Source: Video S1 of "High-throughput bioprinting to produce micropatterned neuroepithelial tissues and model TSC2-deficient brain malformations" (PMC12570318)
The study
The authors use an extrusion bioprinter to deposit small round droplets of extracellular matrix (Cultrex, mostly 800 µm across), seed human pluripotent stem cells on them so that growth is confined to the printed area, and then apply neural induction medium (dual SMAD inhibition with SB-431542 and LDN-193189) containing dissolved Matrigel (4% at first, 2% at media changes every two days). They call the cultures scaffolded neuroepithelial tissues (scNETs).

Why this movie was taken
It is part of the basic description of the method in wild-type cells. Two panels side by side, one micropatterned colony each: left, H1 (human embryonic stem cells); right, 168 (human induced pluripotent stem cells). Label-free greyscale transmitted-light images from an Incucyte live-cell system; no fluorescent marker. The printed clock runs from 00d00h00m to 05d21h00m, apparently about one frame per hour; time zero is probably the start of neural induction, but this is not stated for the movie. Scale bar 200 µm.

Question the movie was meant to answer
How do the shape, size and texture of a micropatterned colony change over about six days of neural induction, and do the two cell lines behave alike?

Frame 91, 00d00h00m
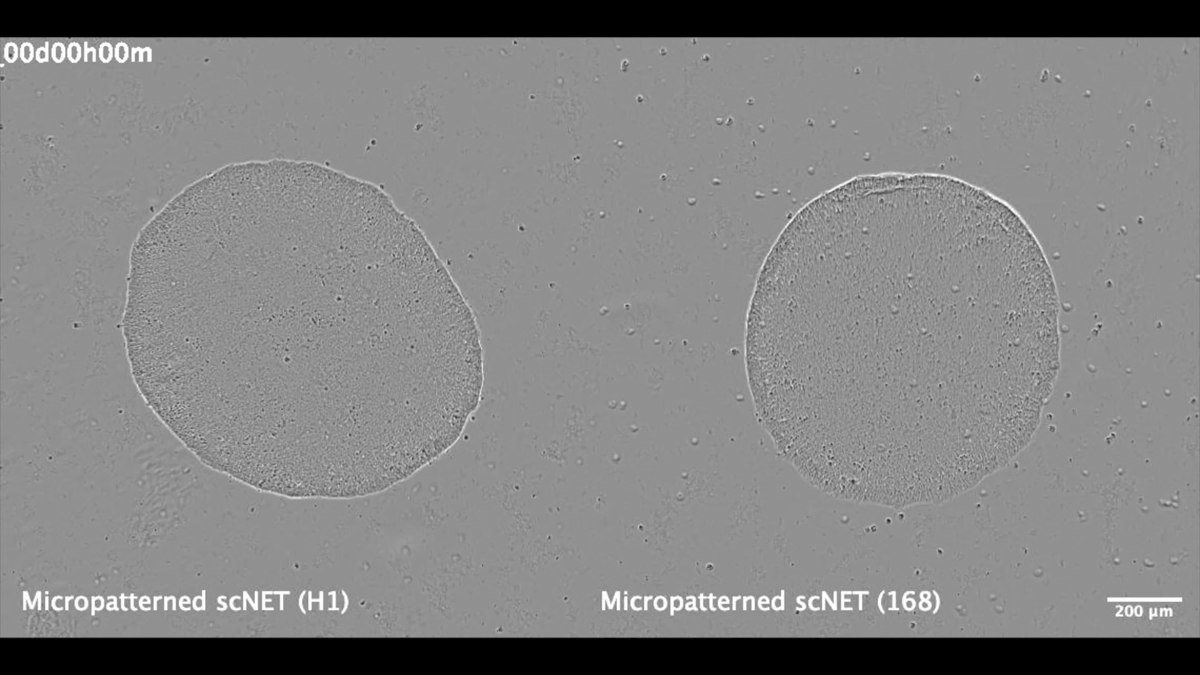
Each colony is a sheet of human pluripotent stem cells held to a printed disc of matrix, because the cells adhere through integrins to the Cultrex and find little to grip beyond it. Within the sheet, E-cadherin junctions and contractile actin bind neighbours into an epithelium, normally with its apical side facing the medium. Dual SMAD inhibition blocks Activin/Nodal/TGF-β and BMP signalling, removing support for pluripotency and for non-neural fates, so such cells typically become neuroectoderm. Dissolved Matrigel adds laminin-rich matrix from above, which in other stem-cell cultures promotes polarisation and lumen formation. The movie asks how this reshapes a confined sheet, and whether H1 and 168 respond alike.

At time zero both colonies are already confluent, with tightly packed small cells, no visible gaps and no visible folds or lumens apart from a short crease near one margin of 168. H1 spans roughly 900–970 µm and 168 about 850–890 µm, slightly beyond the usual print size. A smooth, refractile rim suggests a thickened or taut edge, perhaps supported by a contractile actin cable. Coarser texture near the 168 margin probably reflects denser packing there. Scattered rounded bodies outside are probably dead or unattached cells, and no cells have visibly colonised the surrounding surface.

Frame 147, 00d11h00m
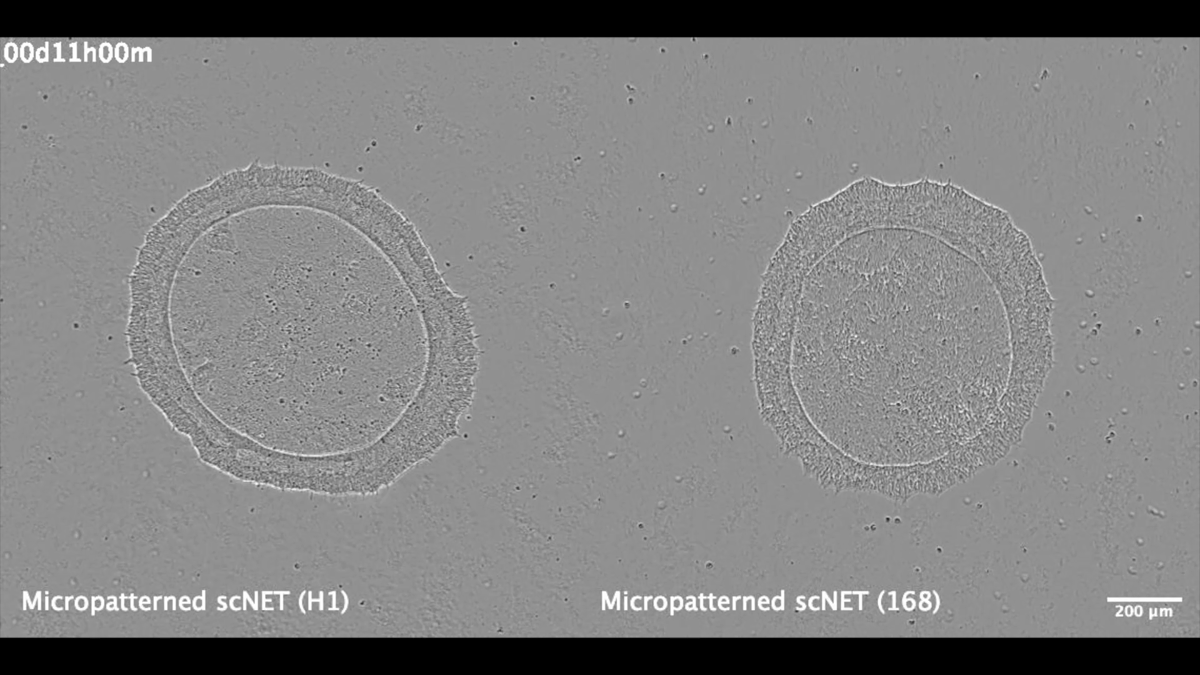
The margin of each colony is probably lifting and folding inward over the sheet, closing like an iris. A sharp inner front travels toward the centre while the outer boundary also draws in, by about 20–35 µm, so each colony loses roughly a tenth of its area; this argues against outward spreading. The fold appears first along the creased side of 168, within about two hours, and encircles H1 by about five. It advances about 15 µm per hour in H1 and nearer 10 in 168, leaving openings near 680 µm in H1 and 590–640 µm in 168. The 168 crease noted at time zero was probably its beginning.

Overlying matrix probably gives the free edge adhesion above as well as below, while actomyosin contraction curls it. In MDCK colonies overlaid with collagen, the sheet also folds in from its periphery with apical surfaces inside, and its edge slows when integrin β1 or Rac1 is blocked (PMC4149355), so crawling of the front may matter as much as contraction. Matrigel likewise folds small micropatterned pluripotent colonies into cysts with a lumen (PMC13341112). This view cannot show height. The scalloped, spiky outer margin and radially striated band suggest cells pulled inward against remaining adhesions. This is probably too early for neural fate to drive it.

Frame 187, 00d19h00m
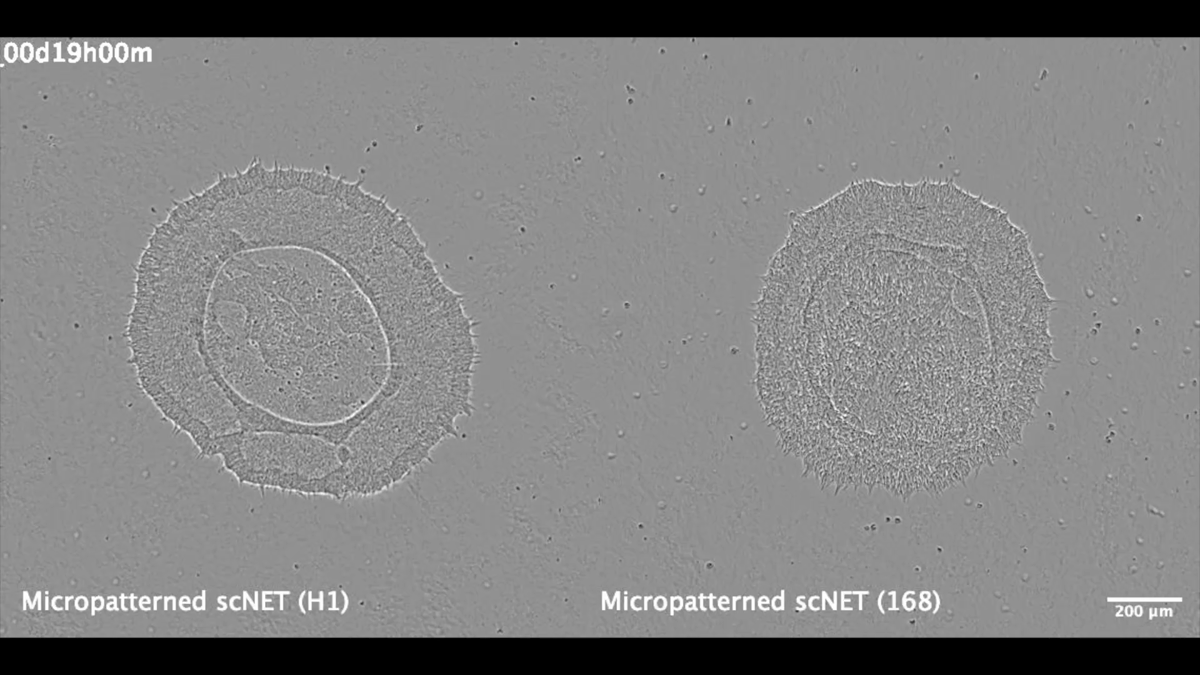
The two lines now diverge in appearance: H1 keeps folding inward as one coherent front, while the 168 front breaks into arcs but keeps advancing where it can be followed. In H1 the opening narrows from about 680 to 485 µm, roughly 12 µm per hour and a little slower than at first, behind an intact, smooth rim, consistent with a contractile edge shared by many cells. A lens-shaped compartment, now about 280 µm long, opens within its folded band near the outer margin from about 12 h. It may be a pocket between the two layers or a second fold. Late curved lines across the uncovered centre suggest that this sheet is beginning to buckle.

In 168 the edge fades first on the coarse-textured side, by about 14 h, and by 19 h only arcs remain. Those arcs still move inward by about 60–80 µm over the interval, slowing in places after about 15–18 h, so the fold has not simply stopped. The overlying layer has perhaps flattened, or thickening central cells hide the edge; loss of contrast alone does not prove closure. Both outer margins shrink slightly further until about 17 h and grow spikier, supporting inward tension against persisting adhesions.

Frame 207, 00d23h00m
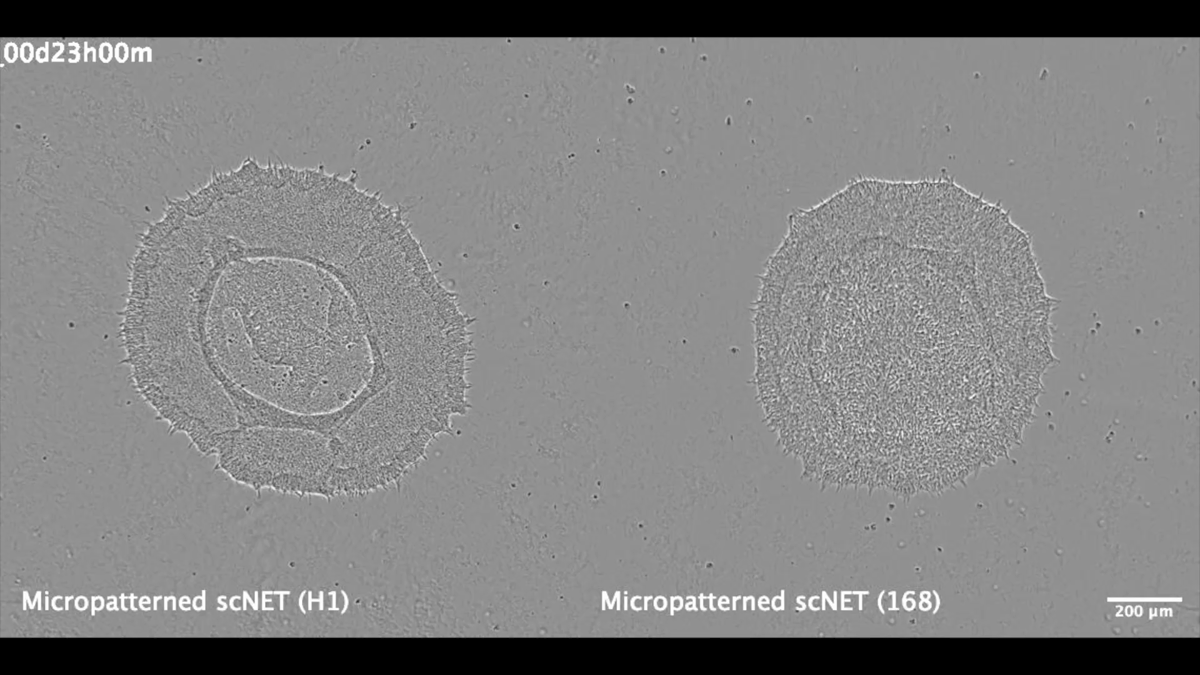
H1 continues to close as one coherent front, but more slowly: its opening narrows from about 485 to 430 µm, near 7 µm per hour per side against about 12 before. Its outer margin keeps its size, so the overlying layer is still advancing over an anchored base. Behind the rim, a smooth band has widened, most where the rim meets the lens-shaped compartment. This could be a thinner leading shelf of cells or a fluid-filled gap within the fold; height information would be needed to decide. The compartment itself persists with little growth. Creases in the uncovered centre change shape from hour to hour, which fits a sheet under shifting compression better than fixed folds.

In 168 the remaining arcs weaken, yet those on the upper flanks still creep inward at about 4–5 µm per hour. A second, fainter contour lies outside them, so 168 shows the same paired outline as H1's rim and smooth band, only with less contrast. Its central cells grow more strongly textured, which helps to hide the rim. The layers may be coming into closer contact or thickening, though fusion is unproven. Its spiky margin stays put, showing that peripheral adhesion survives as the front loses contrast.

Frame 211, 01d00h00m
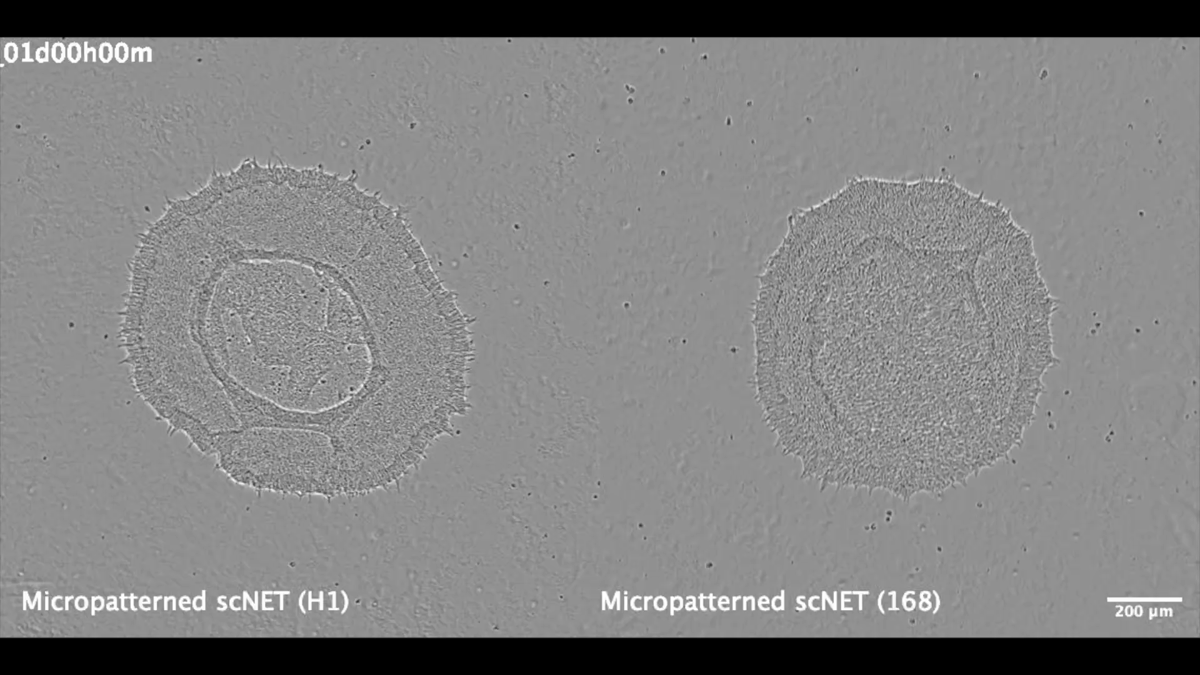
The 168 colony still has an internal boundary between its folded margin and its centre. Within one hour the faint contour becomes a nearly continuous line along the upper part and both flanks, enclosing a region about 480 µm wide, but it stays untraceable on the formerly coarse side. This line is probably the outer of the paired contours behind the front, since the last bright arcs of the rim lay some tens of micrometres inside it on the upper flanks. It reappears along the same path rather than travelling, and the cells look finer-grained across the whole colony at once, so a focus change probably explains much of the difference. This weakens the earlier suggestion that the layers had joined: the fold's edge may have persisted, poorly visible. At one angular corner the line points toward the outer margin, perhaps where the sheet is tethered or two folded segments meet.

H1 changes little in this hour. Its rim stays coherent and its opening narrows only slightly, to about 415 µm, while the central creases rearrange again. Both spiky outer margins hold their positions, so peripheral adhesion still anchors the two sheets.

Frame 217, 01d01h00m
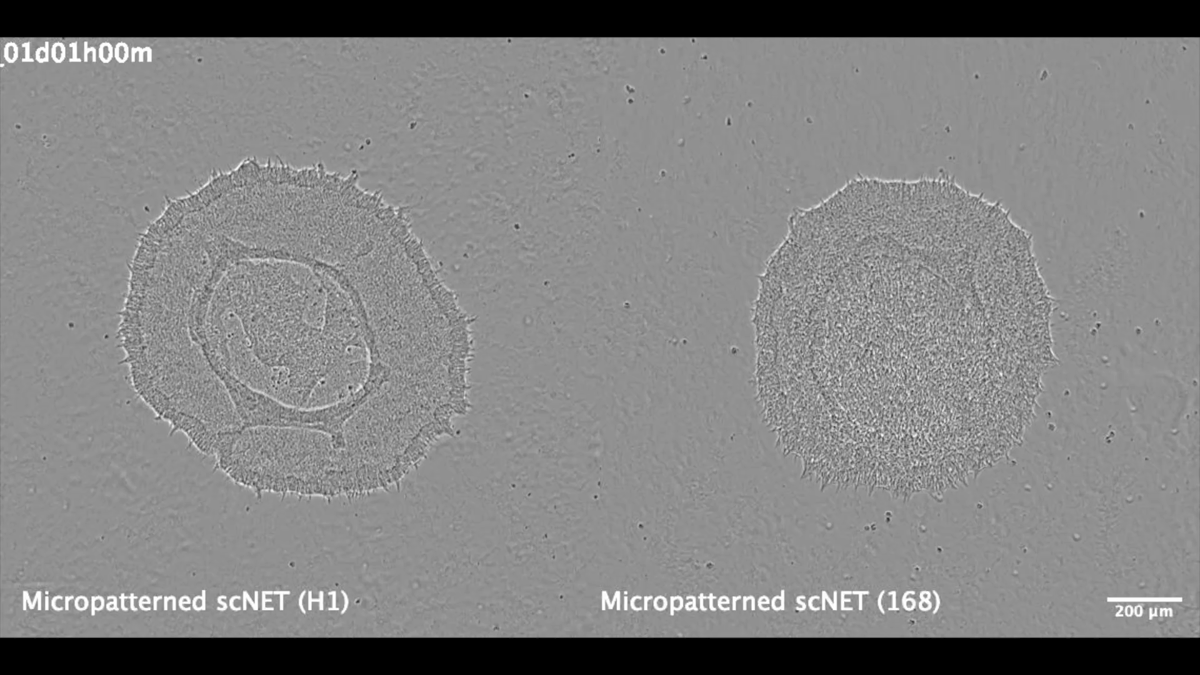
The 168 colony shows no convincing structural change this hour. Its inner boundary fades back to a faint contour along the same path, while the central cells abruptly look coarser and the outer margin stays put. A sheet would hardly erase and rebuild a fold hourly, so this reversal supports the focus explanation: the edge probably persists, stalled, and its visibility cannot be used to time fusion or thickening.

H1 keeps its coherent rim, with the opening almost unchanged at roughly 410–440 µm, so any closure is too small to judge over one hour. The smooth band behind the rim looks broader and more sharply angled at its corners, including where it meets the lens-shaped compartment. This may reflect tension concentrated where the overlying layer is tethered, though focus could contribute. Creases in the uncovered centre shift again, including a longer curved one along one flank, in keeping with a base sheet still buckling without settling into a stable fold.

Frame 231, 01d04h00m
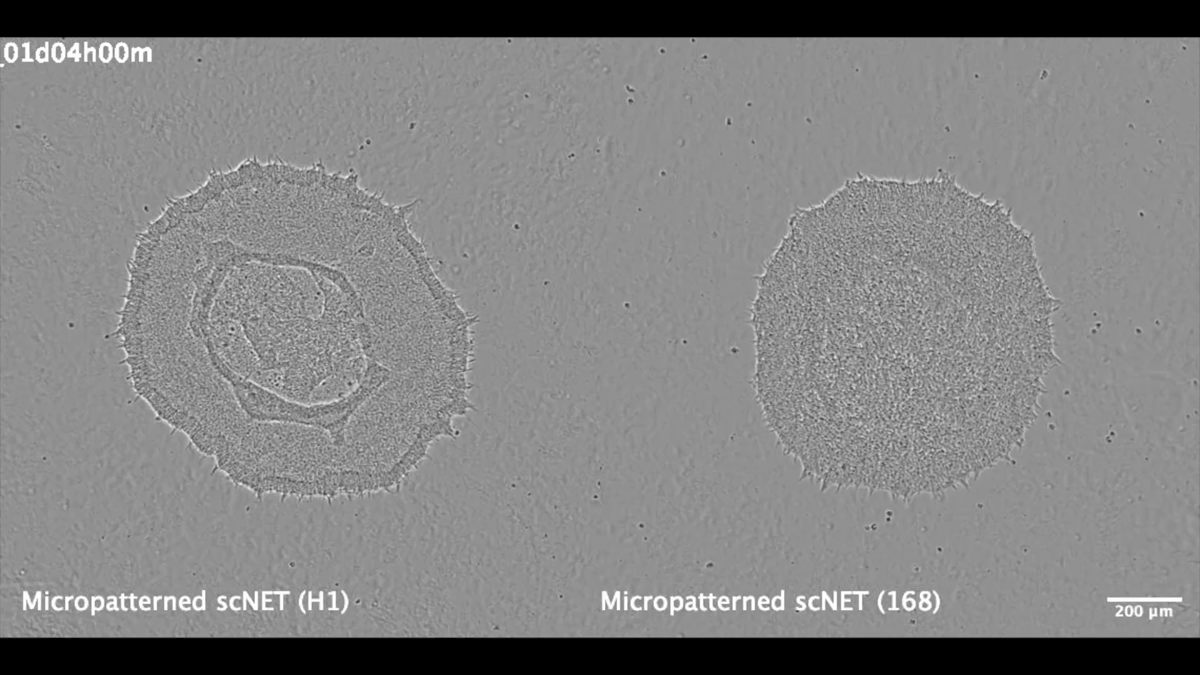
H1 is still closing slowly: its coherent rim tightens from roughly 420 to 400 µm across over three hours, a small change and probably no faster than before. The smooth band behind the rim stays drawn into angular corners, now clear at several points around the opening. This fits an overlying layer pulled inward by a contractile edge but held back at a few tethers. The lens-shaped compartment loses its distinct outline on the side toward the margin, and its cells blend with the surrounding fold. It may have flattened or joined the main fold, though the softer focus leaves this open. The creases in the uncovered centre persist, slightly rearranged.

In 168, a short arc and its angular corner sharpen briefly and then fade, until almost no inner boundary can be traced in a uniformly fine-grained sheet. Fusion or thickening could explain this, but the earlier reversals mean focus could too. Both outer margins remain anchored.

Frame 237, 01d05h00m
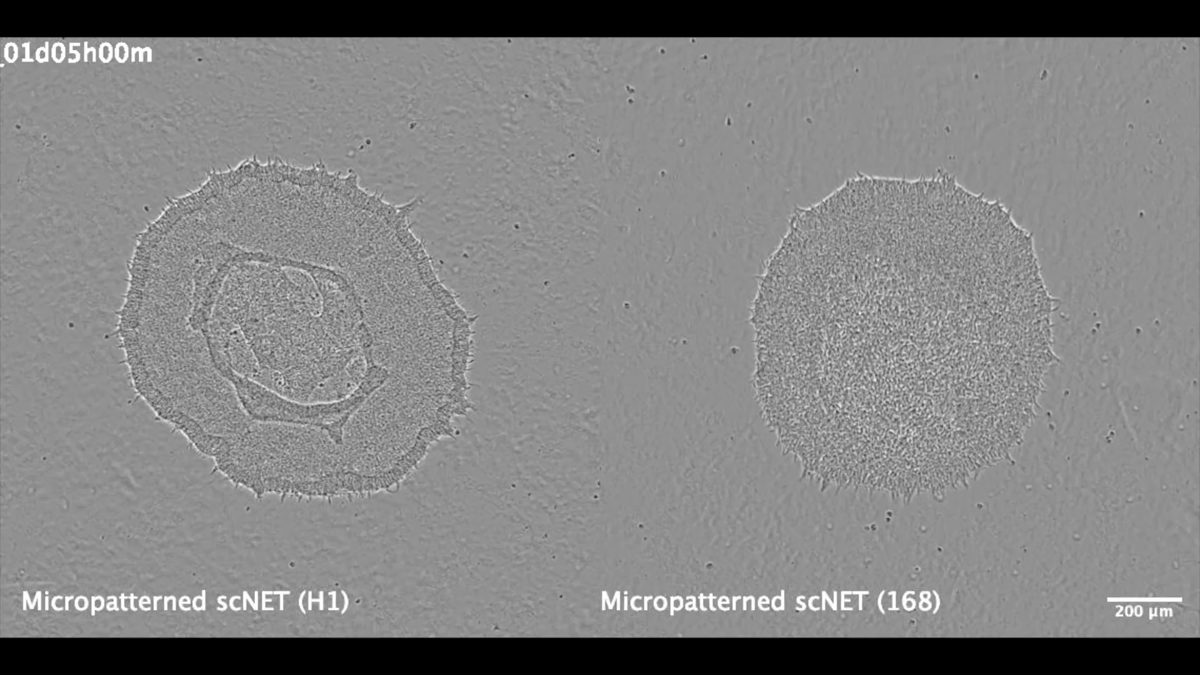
The 168 colony probably still has two zones, although its inner edge remains hard to trace. In this hour its central cells turn abruptly coarser and more contrasted, while the upper and flanking periphery stays finer. The coarse zone is about as wide as the region the inner contour enclosed earlier, and it merges with the periphery on the side where that contour was untraceable. This may mark a centre whose height or layering differs from the folded margin, which weakens the case for complete fusion. The switch is too sudden for the cells to have changed shape across the colony, so focus probably drives the contrast; it cannot be read as neural differentiation.

H1 shows no measurable closure: its rim, angular corners and smooth band hold nearly the same positions. Only the creases in its uncovered centre change slightly. Both spiky outer margins stay put, so peripheral adhesion continues to anchor the sheets.

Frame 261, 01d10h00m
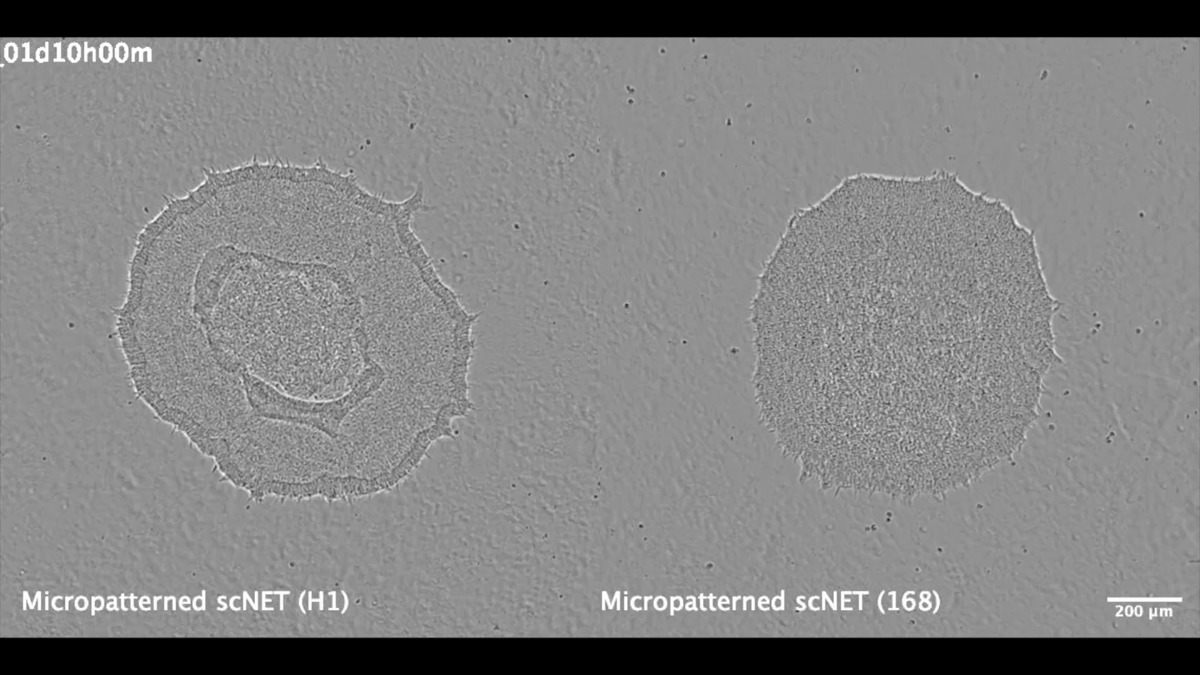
H1 closes only slowly now, and unevenly: its opening shrinks from about 390 to 370 µm over five hours, averaging 2 µm per hour per side, far below the 12–15 µm per hour of the first day. One lower flank of the rim still creeps in at about 5 µm per hour while the opposite upper flank has stopped. Tension in the rim may be balanced by the tethers at some corners, or by resistance from the cells beneath, and not at others. Meanwhile the long creases in the uncovered centre fade progressively from about 7 h, leaving an evenly granular sheet. The buckles have perhaps relaxed or been absorbed as the central cells pack and thicken, although the rim's flanks soften too, so focus may contribute. The smooth band survives mainly at one upper corner and as a crescent on the lower side, suggesting that elsewhere the overlying layer lies closer to the base.

In 168 the coarse centre becomes gradually finer, but the periphery fades with it and the centre keeps about the same advantage in contrast. Focus would dim both together in this way, so the two zones remain and still point to a centre that differs in height or layering. Its margin stays anchored, with smooth concave arcs between spikes along the upper side, as expected of a contractile edge strung between adhesions.

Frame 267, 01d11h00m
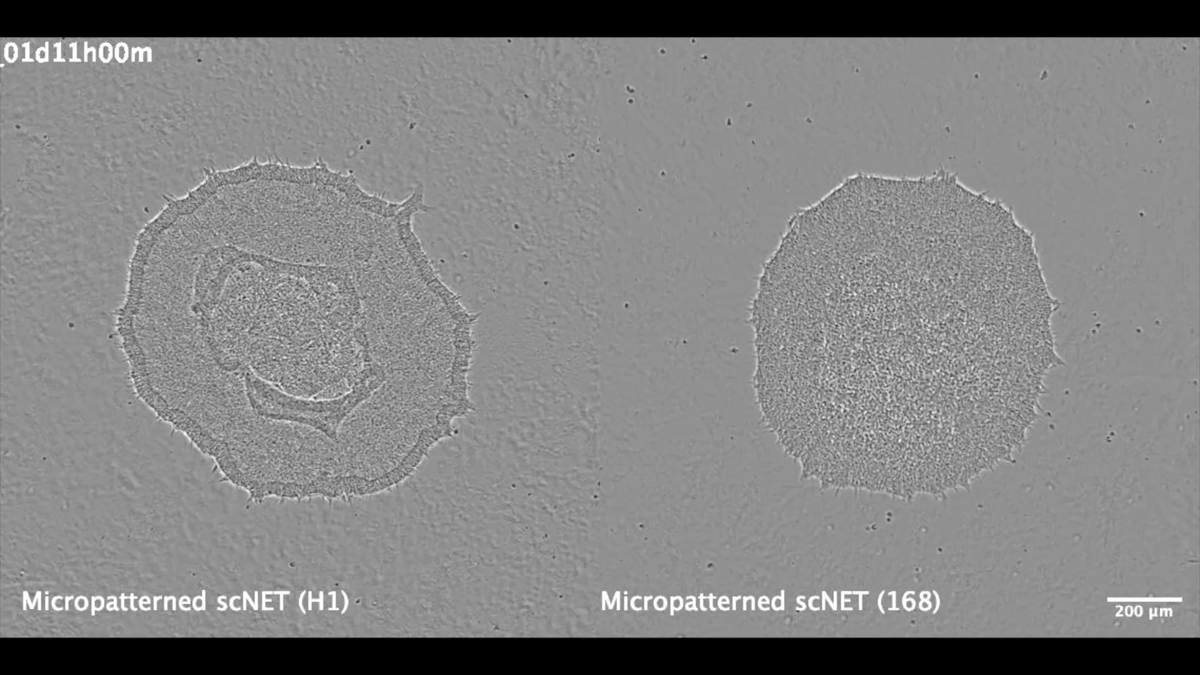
Neither colony clearly changes its architecture this hour. In 168, the central cells again turn abruptly coarse and high in contrast, and the upper and flanking periphery does so much less. The outer margin looks sharper but keeps its outline, so focus probably drives the switch. The coarse zone nevertheless returns to about the same place as at 01d05h, merging with the margin on the same side. Focus alone would not readily pick out the same region twice, so the centre probably does differ in height or layering from the folded periphery. The zone is about as wide as the region the front enclosed when last seen, so it may be the part of the sheet that was never covered, although this does not rule out fusion of the layers elsewhere.

In H1 the rim, its angular corners and the lower crescent nearly hold their positions around an opening near 365 µm, so any closure is slow. Short curved lines reappear in the uncovered centre just inside the upper rim, so the sheet there may not have flattened fully; some buckles perhaps persisted out of focus.

